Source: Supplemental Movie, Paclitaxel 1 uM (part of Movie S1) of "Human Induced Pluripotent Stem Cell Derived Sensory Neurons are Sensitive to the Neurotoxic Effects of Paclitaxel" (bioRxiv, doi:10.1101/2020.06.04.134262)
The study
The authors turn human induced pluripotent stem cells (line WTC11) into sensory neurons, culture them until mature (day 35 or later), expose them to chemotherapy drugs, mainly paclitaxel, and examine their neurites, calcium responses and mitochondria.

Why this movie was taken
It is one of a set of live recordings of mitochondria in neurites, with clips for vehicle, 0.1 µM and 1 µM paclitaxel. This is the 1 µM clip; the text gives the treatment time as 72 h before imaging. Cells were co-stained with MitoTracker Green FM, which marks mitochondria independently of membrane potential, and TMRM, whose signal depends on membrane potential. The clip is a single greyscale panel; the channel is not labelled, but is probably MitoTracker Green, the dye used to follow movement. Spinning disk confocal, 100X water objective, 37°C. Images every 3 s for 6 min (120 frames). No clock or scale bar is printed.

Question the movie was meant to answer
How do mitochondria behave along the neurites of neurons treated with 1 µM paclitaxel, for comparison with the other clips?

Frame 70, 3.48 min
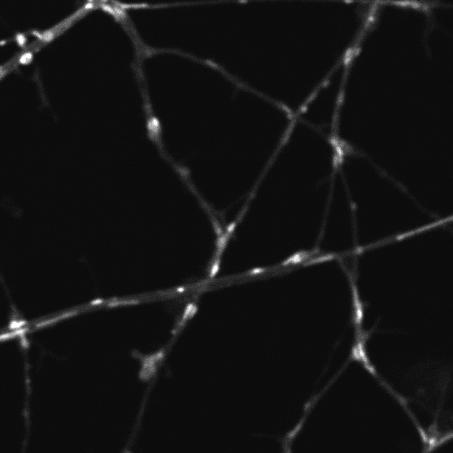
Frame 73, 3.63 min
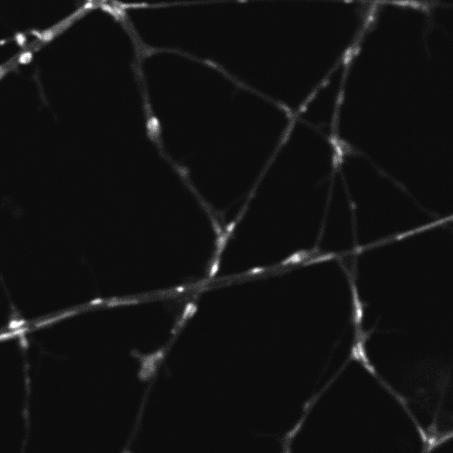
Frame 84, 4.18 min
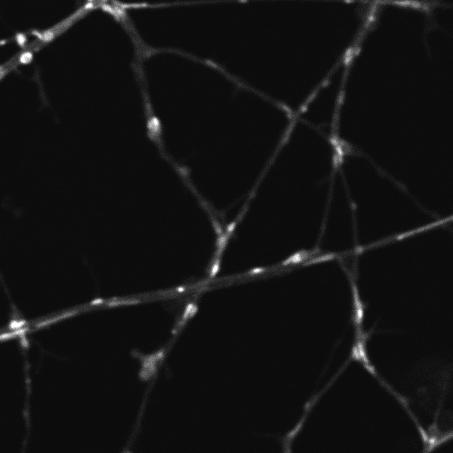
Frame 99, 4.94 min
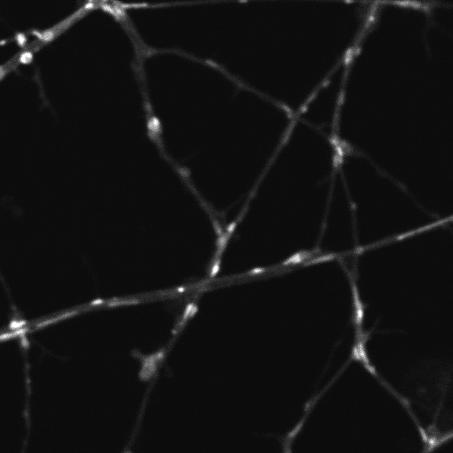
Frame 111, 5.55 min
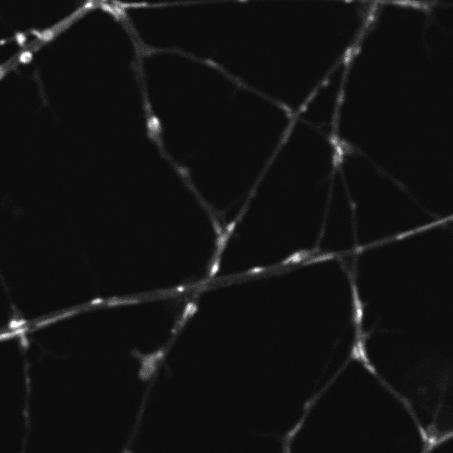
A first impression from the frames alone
The rounded mitochondrion ends as a hollow ring or cup, not a filled ball. In the frames, this bright body starts as a solid, slanted rod and is a compact oval by about 2 min. From about 3-4 min it shows a dimmer centre with a brighter, uneven rim, clearest around 4.4-5.1 min, and it keeps that form to the end. The notes call it a ball with crescent-like staining and do not follow up the hollow centre. In other cells, stressed or depolarised mitochondria can become donuts (a rod closing on itself) or cup-shaped spheroids that enclose cytoplasm, and both differ from simple matrix swelling. My inference is that this organelle passed from rod to ring or cup in minutes while staying in place. A swollen organelle with a cleared matrix, or a dye-filled varicosity around a vacuole, would look similar at this resolution. Only one object shows it.

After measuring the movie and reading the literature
One mitochondrion rounds up, dim on one side
In a paclitaxel-treated human sensory nerve fibre, one brightly stained rod, probably a single mitochondrion, shortened in place over a few minutes into a ball with a growing dim area on its outer side, which fits a cup, a bent rod or an off-centre vacuole but not a symmetric hollow ring.

What cannot be tested comes first. This clip has one plane, clipped brightness and no membrane-potential channel, so the structure inside the body and the cause of the change stay open. The event is one object of 24 tracked in this movie, 0 of 30 at 0.1 uM, and 0 of only 4 trackable in vehicle. No drug effect can be claimed.

What is seen is solid for that object. A bright rod on the lower edge of a thick neurite goes from 24.9 x 6.5 px to 13.2 x 10.4 px while hardly moving, along one smooth exponential of about 1.6 min. As it rounds, the side facing away from the neurite dims relative to the rest: the contrast climbs from -9 to 63 grey levels, is positive by frames 21-30 and never reverses. The bright oval beside it stays solid, and simulated solid bodies give no such contrast.

It is not a symmetric hollow ring. Averaged images show a C or notched disc, with no outer rim or central dip on the dim side. Simulation was used as a positive control: a concentric cavity or face-on donut gives either a visible rim or almost no one-sided contrast, never the observed pair. A cup, a C and an off-centre vacuole can all match.

I favour, at about 40%, an indented spheroid formed by shortening. Uncoupled mitochondria in fibroblasts and HeLa cells do this within minutes, and the apparent rings are cups, vases or biconcave discs by volume EM. An off-centre vacuole is close behind at 30%: EM of nerve from paclitaxel-treated mice shows such organelles. Against simple shortening, the fitted ellipse keeps its area and its symmetric volume rises about 1.8-fold. A rod bending into a C fits frames 101-120 slightly better than a filled ellipse, but not the middle of the movie.

Possible causes, all untested here, are lower membrane potential, which the paper reports at this dose as a culture average; the redox or injury-linked rounding known in mouse axons; or light damage with co-loaded TMRM.

The paper uses the movies only for movement and describes no shape change. Fig. 6 is too coarse to show one, and Figs S1, S2 and the tables concern other matters. What is left as new is one live instance, in a human sensory neurite, of a kind of change already known. Unclipped data, the TMRM channel, z-stacks and correlative EM would decide it.

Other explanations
1. Swelling with an off-centre cleared matrix or vacuole (about 30%). For: paclitaxel nerve EM shows a swollen mitochondrion with cristae collapsed at one pole and a large vacuole (PMC3924235 Fig. 4); a simulated off-centre vacuole gives arc-minus-sector 76-93 with no visible rim at sigma 1.2, as the cup gives 53-70; envelope volume rises about 1.8-fold if axially symmetric. Against: thresholded area falls from 125 to 108 px2, but this depends on the threshold and on bleaching.
2. Rod bending into a C (about 15%). For: a simulated C gives 44-95 at sigma 1.7-2.2 with no rim; in frames 101-120 the bent-tube fit beats a filled ellipse (rms 9.2-9.7 vs 10.1-10.2), centreline 21 px vs 19 px at the start. Against: at frames 91-100 the fit is marginally worse (10.0 vs 9.8); in frames 31-90 it fattens instead of bending and is no better than the ellipse.
3. Tilt or rotation, overlapping organelles or a dye-filled varicosity (about 13%). For: single plane, unknown pixel size, body bulges from the neurite. Against: no second object arrives; one compact body throughout.
4. Compression, clipping, focus or bleaching artefact (about 2%): controls in checks.
Cause, compatible with 1-2 and with the best explanation: light damage. A phototoxic shape change occurred with red dyes including TMRM, not with MitoTracker Green (PMC11853634); TMRM was co-loaded here. Not tested.

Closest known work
Nearest, opened: PMC5762872. CCCP in MEF and HeLa cells; live tube-to-globule in minutes, apparent rings that EM shows are indented spheroids; some bend and shrink into a ring shape. Same: in-place shortening, time scale, dim interior. Differs: acute uncoupler, not neurons, most mitochondria respond. Left as new: one instance in a paclitaxel-treated human sensory neurite.
PMC4802380 (opened): mouse axons; short mitochondria round up and re-elongate in redox events, and about 61% round permanently after crush. Same: axonal mitochondria rounding. Differs: the passages read mention no cup or notch; no re-elongation in this clip.
PMC3924235 (opened): paclitaxel-treated mouse nerve; swollen and vacuolated axonal mitochondria by EM. Same drug class of damage and compartment; differs: fixed, no time course.
PMC11853634 (opened): light-induced pearl-necklace mitochondria in fibroblasts with red dyes; different shape.
PMC8612704 (opened): injured DRG axons; potential and motility loss; no rounding in the passages read.
Not opened: PMC4247758, mitochondrial spheroids and anticancer drugs; PMC5634687, review stating paclitaxel opens the permeability pore with depolarisation and swelling.

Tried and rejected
Closed symmetric ring, donut or concentric cavity: not reproduced by simulation at any blur tested. Caveat: absence of a visible rim alone is not proof, because blur of 1.7 px hides it, and an off-centre vacuole with a thin wall shows no rim even at 1.2 px. Onset at frame 62: the notch is measurable by frames 21-30. Compression or clipping: checks. Focus: a check. My earlier argument that falling area favours shortening over swelling is withdrawn: the ellipse fit shows no fall. Whole-body signal falls 11% (37.7 to 33.5) against 16% in the oval, 8% in the swelling and about 4% in the whole frame; clipping makes a dye budget impossible. Uninformative metrics: weighted-centroid offset; flank-minus-notch at r=3, positive from the start because of rod shape; interior range in the dim large swelling. Other 'rounding' hits ((372,16), (117,302), 0.1 uM (321,151)) are segmentation changes around steady spots. A vehicle object goes the other way, a dim curved loop becoming a compact rod as the adjoining neurite fades: not a repeat, but curved profiles occur without drug. Pixel size not recoverable.

